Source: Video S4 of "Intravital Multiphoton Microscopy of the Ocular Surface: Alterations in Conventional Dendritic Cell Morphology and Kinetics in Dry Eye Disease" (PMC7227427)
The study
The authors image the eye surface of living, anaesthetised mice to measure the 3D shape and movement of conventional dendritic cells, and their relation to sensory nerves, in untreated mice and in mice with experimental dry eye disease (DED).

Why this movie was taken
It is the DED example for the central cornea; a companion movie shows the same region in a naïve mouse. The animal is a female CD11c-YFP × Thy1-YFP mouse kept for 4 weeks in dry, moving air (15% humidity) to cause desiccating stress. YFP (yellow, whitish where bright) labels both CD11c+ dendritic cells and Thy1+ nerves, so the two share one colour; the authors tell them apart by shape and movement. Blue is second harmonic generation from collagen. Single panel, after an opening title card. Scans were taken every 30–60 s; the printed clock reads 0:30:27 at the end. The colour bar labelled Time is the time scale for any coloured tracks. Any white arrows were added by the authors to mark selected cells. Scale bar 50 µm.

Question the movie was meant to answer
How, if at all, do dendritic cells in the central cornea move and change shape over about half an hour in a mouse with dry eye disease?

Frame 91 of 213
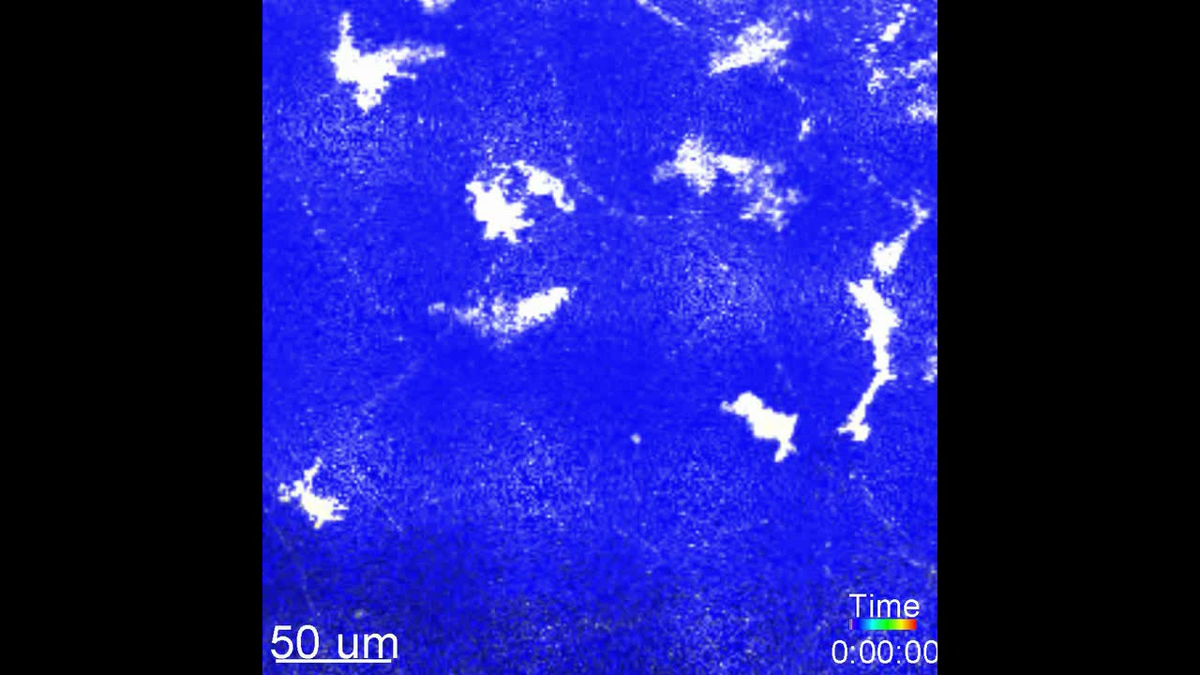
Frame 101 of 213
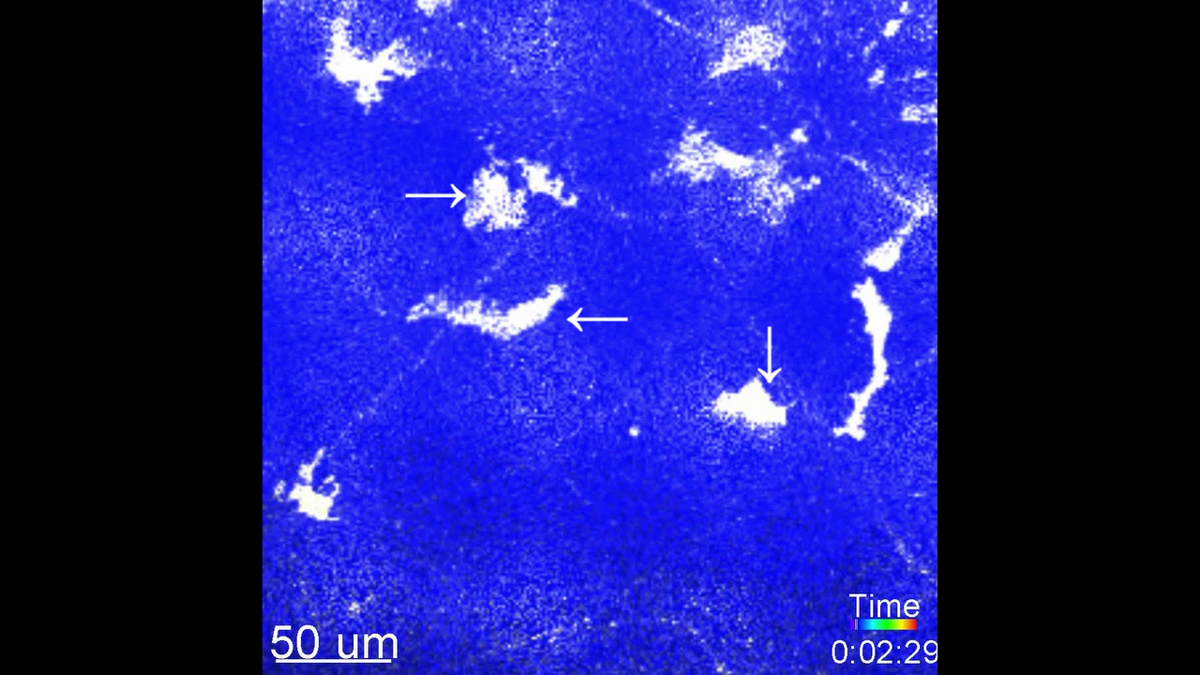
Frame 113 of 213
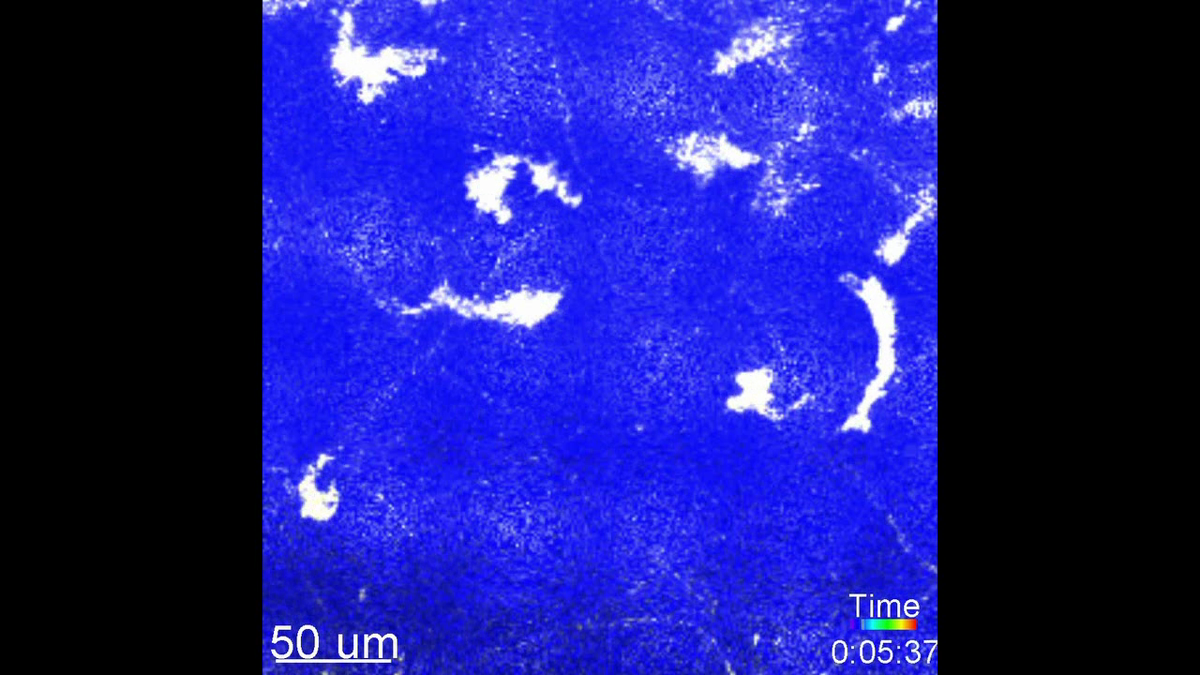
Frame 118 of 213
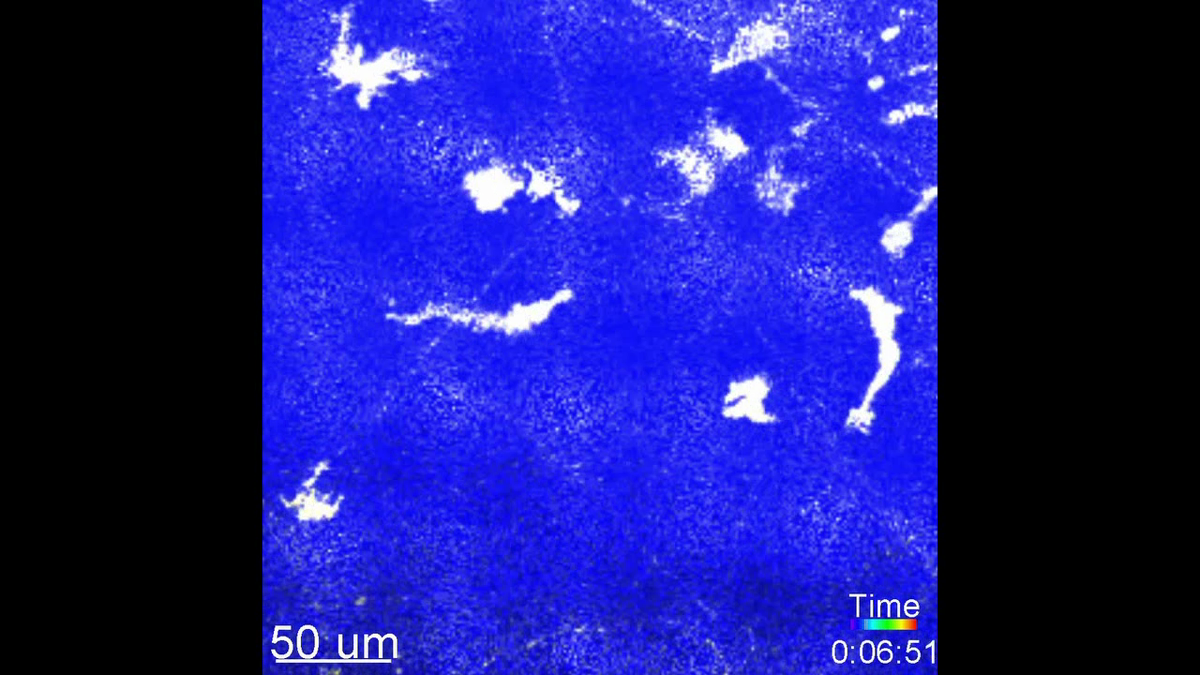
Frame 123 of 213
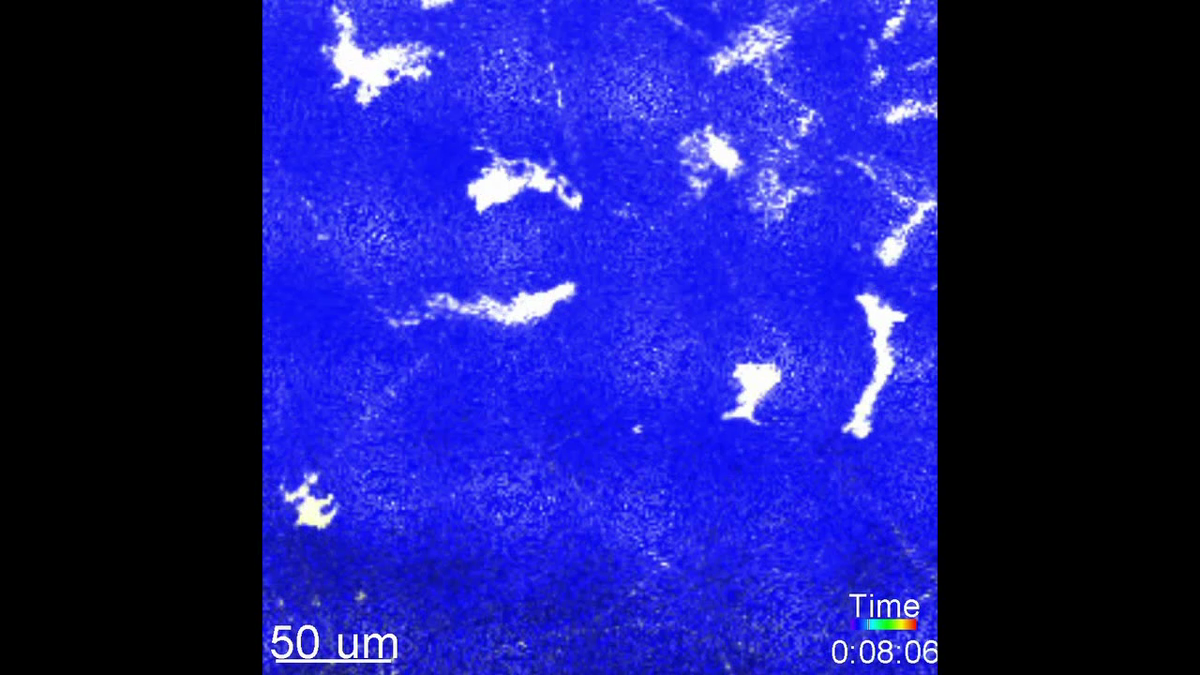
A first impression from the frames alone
The longest-lived process is the one collinear with the axon. Side spikes on this cell come and go within one or two scans, yet one finger stays on the same upper flank for about 17 minutes. It points along the beaded line, which seems to continue from its tip in frames 101, 103 and 153. The finger shortens by about 18:02 and gives way to star arms by 18:39. The axon stretch near the cell becomes hard to see soon afterwards. Selective stabilisation of one process by a nerve would be a specific form of neuro-immune interaction. Persistence and alignment are seen. Stabilisation by contact is inference, and a shared depth shift could hide both finger and axon late in the movie.

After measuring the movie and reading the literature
Immune cell finger reaches a corneal nerve line
In a dry-eye mouse cornea, one finger of one immune cell reached towards a thin nerve for about 18 minutes before retracting, but another arm of the same cell lasted just as long, so the movie does not show that the nerve stabilised it.

What cannot be tested comes first: depth is lost in this projection, no nerve was cut or silenced, and everything below concerns one finger of one cell, with seven other cells as comparison.

The lower-left dendritic cell does keep one upper finger for a long time. Across 50 scans about 37 seconds apart, it is extended in 24 of the first 30, with brief shortenings, and gone by about 19 minutes. Time-averages reveal a beaded line, a probable thin axon, reaching the finger's tip region.

Three parts fail. First, the finger is not uniquely long-lived: the left arm is extended in 24 of the same 30 scans, and tip tracking makes it the cell's longest process at 22 minutes. Only a stricter cut-off puts the finger ahead. Second, the two are not truly collinear; the finger is about 11 degrees steeper, with its tip 3 micrometres to one side of the straight line, though a bend in the line would bring them to 1.4-3.5 micrometres. Third, axon contrast is the same before and after retraction (9.5 and 9.3) and fades near the cell only in the last minutes. A focus shift is thus unlikely, but the finger withdrew while the nerve was still there.

Do long-lived tips sit nearer nerves? Field-wide, no: 2.3 against 2.5 micrometres here and 1.9 against 2.3 in the naive cornea. Because that automatic map was impure, I repeated the test with hand-traced nerves: at most 1 of 19 long-lived tips lay within 2 micrometres, against 11 of 134 short-lived ones. One result goes the other way. Inside this cell alone, longer tracks lay nearer nerves once two faint lines were drawn in (rho -0.61, p=0.005, 19 non-independent tracks), but not without them (rho -0.05). It depends on subjective tracing, so it is a lead only. Simulated twofold effects were detected 76% of the time; smaller ones could be missed.

The best explanation, at about 65%, is the familiar extension and retraction of processes in a near-stationary corneal dendritic cell where nerves are close everywhere. Such cycling is described, as are dendrites crossing nerve endings. The source paper reports that nerve contact goes with larger, less motile cells, and its Figure S4A shows static processes in line with a beaded axon. It reports no process lifetimes in what I read, including Figure S2. Stabilisation of a process by a nerve remains possible but unsupported; a test needs depth-resolved stacks, a separate nerve colour and many cells.

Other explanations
1) Nerve contact stabilises this process (about 15%). For: tip near the axon end for about 18 min (1 finger of 1 cell); the within-cell trend; whole-cell data in the paper. Against: equal-lived left arm, no field-wide relation (6 cells), retraction with the axon still visible.
2) The nerve or its groove passively orients processes without changing lifetime (about 15%). For: rough alignment; a second faint line runs below the cell and the later lower process points roughly towards it. Against: 11 deg kink; rotated-null positions are as close in 12-23% of placements for the finger.
3) Overlap in projection at different depths. Untestable here and compatible with any of the above.
4) Focus or depth shift removed both finger and axon (under 5%): axon contrast is unchanged at retraction; the late fading (scans 40-49) comes over 5 min after retraction.

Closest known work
Nearest: PMC7227427 (source, opened): nerve contact goes with larger, less motile cDCs; same preparation, but per cell. What would be left as new is only process-level lifetime, which is not supported here. PMC5090364 (opened): cornea DC dendrites contact and cross nerve endings, denervation removes dendriform DCs; fixed tissue, no dynamics; remarks that nerve density makes proximity expected. PMC9939765 (opened): cites repetitive extension and retraction in stationary corneal DCs (dSEARCH), shows macrophage processes cycling every 2-3 min and damage-directed ones stable over 2-3 h; not nerve-directed. PMC9101330 (abstract only): human corneal DC time-lapse. PMC3049770 (abstract only): neuronal filopodia and axon contacts.

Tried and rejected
Focus shift as shared cause: rejected. Duplicate frames: removed. Drift: at most 4 px, corrected. First lifetime-distance run gave no output, rerun. That automatic map traced cell outlines and the left image edge, so it put the left arm only 2.3 um from a 'nerve'; I repeated the test with hand-traced nerves, which puts it about 9 um from the left-bending line and 33 um from the straight axon. The hand trace is subjective and was not checked against an independent map. Measurements that do not fit my reading: the within-cell trend; the finger leading at the 14 um cut-off. A check also gave a weak DED correlation in the direction opposite to stabilisation (rho 0.17, p=0.04); not relied on. The 'far' time series in a check is contaminated by the elongated cell and not used.

